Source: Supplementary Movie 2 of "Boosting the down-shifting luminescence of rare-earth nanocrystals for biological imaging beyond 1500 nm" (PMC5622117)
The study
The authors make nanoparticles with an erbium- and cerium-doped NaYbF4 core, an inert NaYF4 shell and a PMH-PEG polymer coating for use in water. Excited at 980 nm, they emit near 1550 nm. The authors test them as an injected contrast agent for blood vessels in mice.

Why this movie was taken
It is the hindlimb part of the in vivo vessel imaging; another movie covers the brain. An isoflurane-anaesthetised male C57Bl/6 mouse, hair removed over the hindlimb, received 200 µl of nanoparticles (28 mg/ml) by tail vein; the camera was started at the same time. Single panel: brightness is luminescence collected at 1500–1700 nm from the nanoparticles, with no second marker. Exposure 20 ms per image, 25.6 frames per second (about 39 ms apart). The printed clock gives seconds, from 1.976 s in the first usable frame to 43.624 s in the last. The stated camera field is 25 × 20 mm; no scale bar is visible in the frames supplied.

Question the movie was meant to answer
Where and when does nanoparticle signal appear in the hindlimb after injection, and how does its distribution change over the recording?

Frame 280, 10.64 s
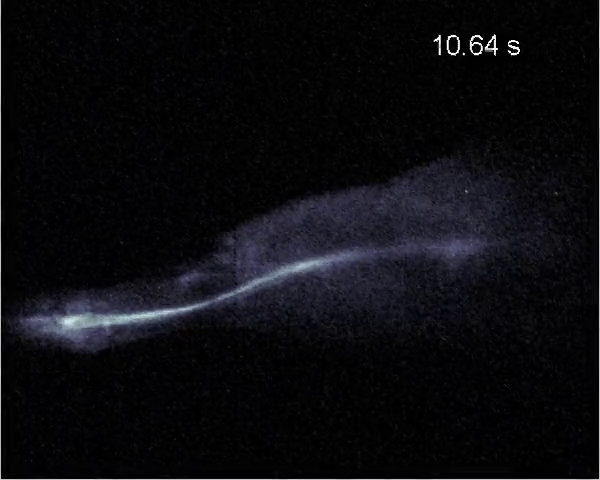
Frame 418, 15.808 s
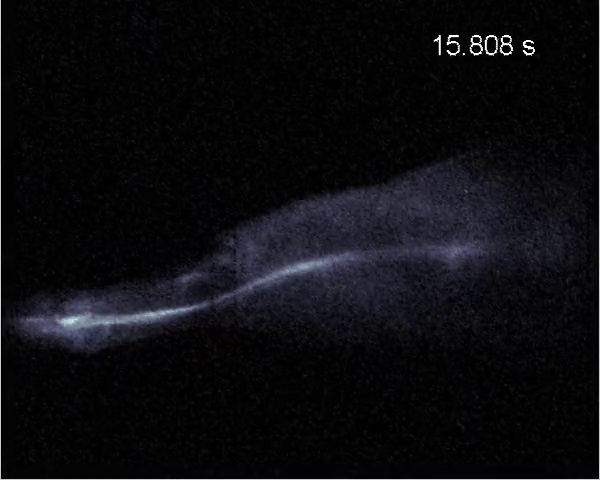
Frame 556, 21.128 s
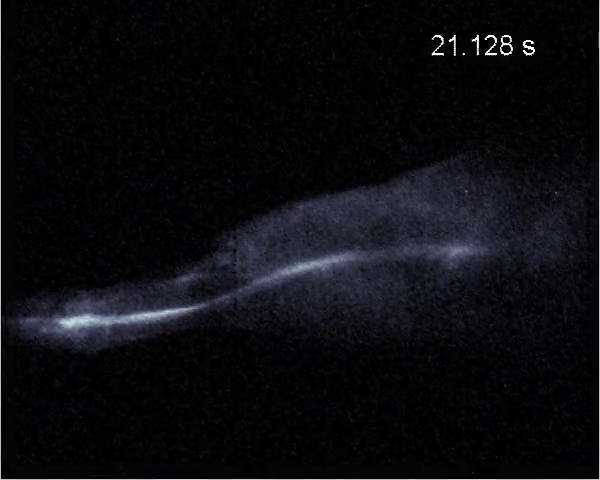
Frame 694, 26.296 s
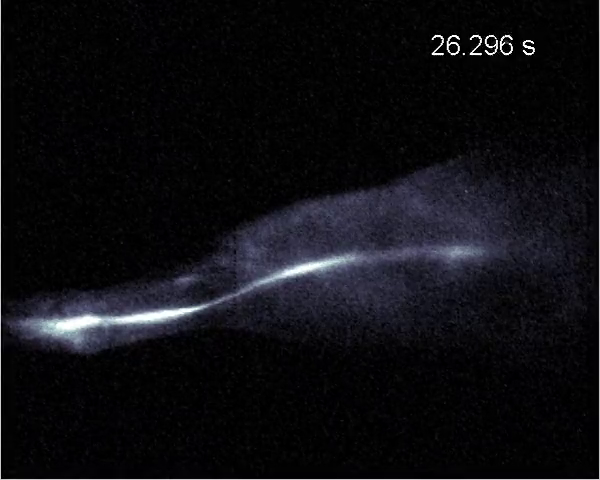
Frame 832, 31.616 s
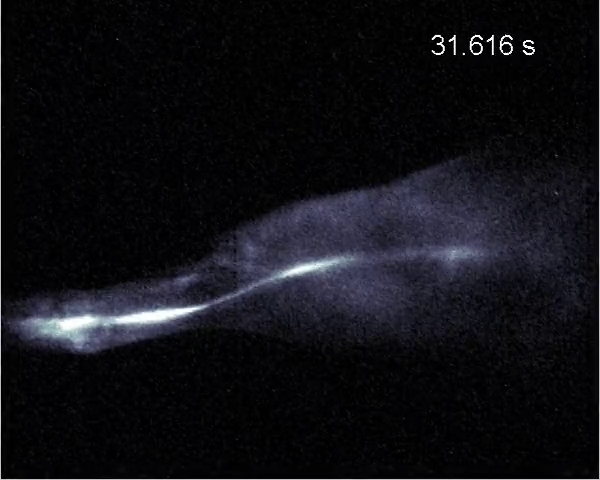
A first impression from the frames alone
The second tracer rise runs roughly foot-first, the reverse of the arterial first pass. Seen: in the first pass a sharp front runs from thigh to foot by about 2.66 s. In the later rise the lower leg and foot brighten first (from about 17-18 s), the lower leg and mid-course gain strongly from about 21-22 s, and the knee and proximal thigh stretches follow about a second later, with no sharp front. Inference: a late pulse of tracer in arterial plasma should repeat the thigh-to-foot order within about a second. Reversed timing suggests that part of the rise is labelled blood returning in a vein beside the artery, blurred because capillary transit times vary. The mid-course preceding the knee does not fit a simple ascending column unless the vein lies deep or narrow at the knee.

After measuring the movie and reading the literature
Late tracer rise is not foot-first
In one mouse leg movie a second brightening of the vessel line is real, but it begins near both ends and reaches the knee late, rather than moving from foot to thigh, so it does not by itself show blood returning up a vein.

After a tail-vein injection, tracer enters the mouse hindlimb as a front travelling from thigh to foot. The first reader proposed that a later brightening, around 17 to 25 s, travels the other way and reveals blood returning in a vein beside the artery. The tests that would settle this (raw data, Doppler, vein occlusion, more mice) cannot be run. There is one event in one mouse.

The late brightening is real, but its order along the whole limb is not foot-first. Of 456 position pairs with distinguishable half-rise times, 245 are foot-first; at a quarter of the rise only 168 of 511 are. The most proximal stretch reaches a quarter of its rise at 20.2 s, before the foot at 22.4 s, and at half-rise the foot follows the lower leg. The same method recovers the first-pass front clearly (Spearman -0.90). Simulated ascents show that a delay of 1 s or more would usually have been seen; 0.5 s would not.

Some of what the reader saw stands. The lower leg leads the knee by about 0.8 s at half-rise. If only the early step to 22-23 s is scaled, foot, lower leg and knee do follow in that order, but thigh and proximal end are as early as the foot or earlier, making a V rather than a wave. The 75% time also leans foot-first, but the foot is partly saturated by then and the trend is not significant after flank subtraction. The knee was still fading from the first pass until about 21-22 s, which can mask its start.

Tissue away from the vessel mostly brightens over the same seconds, so I favour a rising tracer level seen through a blurred mixture of vessels and tissue. That cause is inferred. Some venous signal is likely, since the lower-leg line widens on one side, but artery and vein are not separated, and sideways shifts are comparable to limb drift.

The paper does not plot this rise. Its Supplementary Fig. 14 draws a vein beside the artery from principal components. The limb jumps by 4 to 8 pixels at about 4.1 s; an analysis spanning that jump reproduces a displaced double line, and motion correction removes it. The authors' frame window is unknown, so movement as the source is an inference.

The nearest opened method paper, registered retinal angiograms (PMC4218721), reports ordinary artery-to-vein filling. Nothing biologically new remains.

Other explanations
1. Labelled blood ascending one companion vein (first reader). For: distal-half order in the early step, leg before knee, one-sided widening. Against: proximal end as early as the foot or earlier; foot t50 later than leg; delay of 1 s or more disfavoured. A fast ascent (about 0.5 s) cannot be excluded. Some venous signal in the mix about 0.6; an ordered whole-line ascent shown here about 0.1.

2. Second arterial pulse, thigh to foot. For: earliest t25 at the proximal end; negative t25 rho in all six late-peak wide-band settings, -0.40 to -0.66. Against: no front, t75 has the opposite sign, leg leads thigh. A spread of about 1 s could hide in a 5 s rise. About 0.15.

3. Movement or display artefact. For: drift begins near 23 s. Against: off-vessel rise continues to 44 s; background flat to about 35 s. As cause of the rise about 0.05; as a distorter of local timing likely.

4. Change of vessel calibre or limb flow: not testable here.

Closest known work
PMC5622117 (source; opened): same movie; first-pass arterial speed and PCA artery/vein map; no second-rise timing.
PMC4218721 (opened; nearest method): registered rat retinal angiograms with pixel half-rise times, arteries then capillaries then veins. Same idea; different organ, and no late reversed wave.
PMC7303218 (opened, passages): NIR-II hindlimb reperfusion after clip removal; induced flow restoration rather than a late rise in an intact limb.
PMC8634491 (opened, passages): review of NIR-II PCA artery/vein maps; no hindlimb late-rise order in the passages read.
PMC2626246 (not opened; abstract opening): ICG time-series in ischaemic mouse hindlimb.
Left as new: nothing biological; only the negative timing result and a caution on motion in Fig. S14a.

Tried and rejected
Separate upper ('artery') and lower ('vein') bands: timing differed by up to about 2 s, the lower side often earlier at mid-course, which is also the side the limb drifts towards; neither gives a monotonic order.
Difference-image offsets of +2 to +5 px looked venous, but a shifted bright line makes such dipoles; total-profile shifts are smaller and comparable to limb-edge drift.
Wide bands of three sizes, two baselines and two peak windows: no setting gives a whole-line foot-first order at t50 (rho -0.34 to +0.20); the early-peak window gives a V shape.
Third rise: t50 36.1-38.0 s without clear order, foot saturated.
First registration attempt failed. Whole-image correlation under-measured the thigh shift, so edges were used; some edge fits (x=110, 370, early windows) were unreliable and not relied on.
Brain movie: gradual rise and field movement near 10 and 30 s; not a control for limb order.
Not possible: raw unsaturated data, Doppler, vein occlusion, more mice.

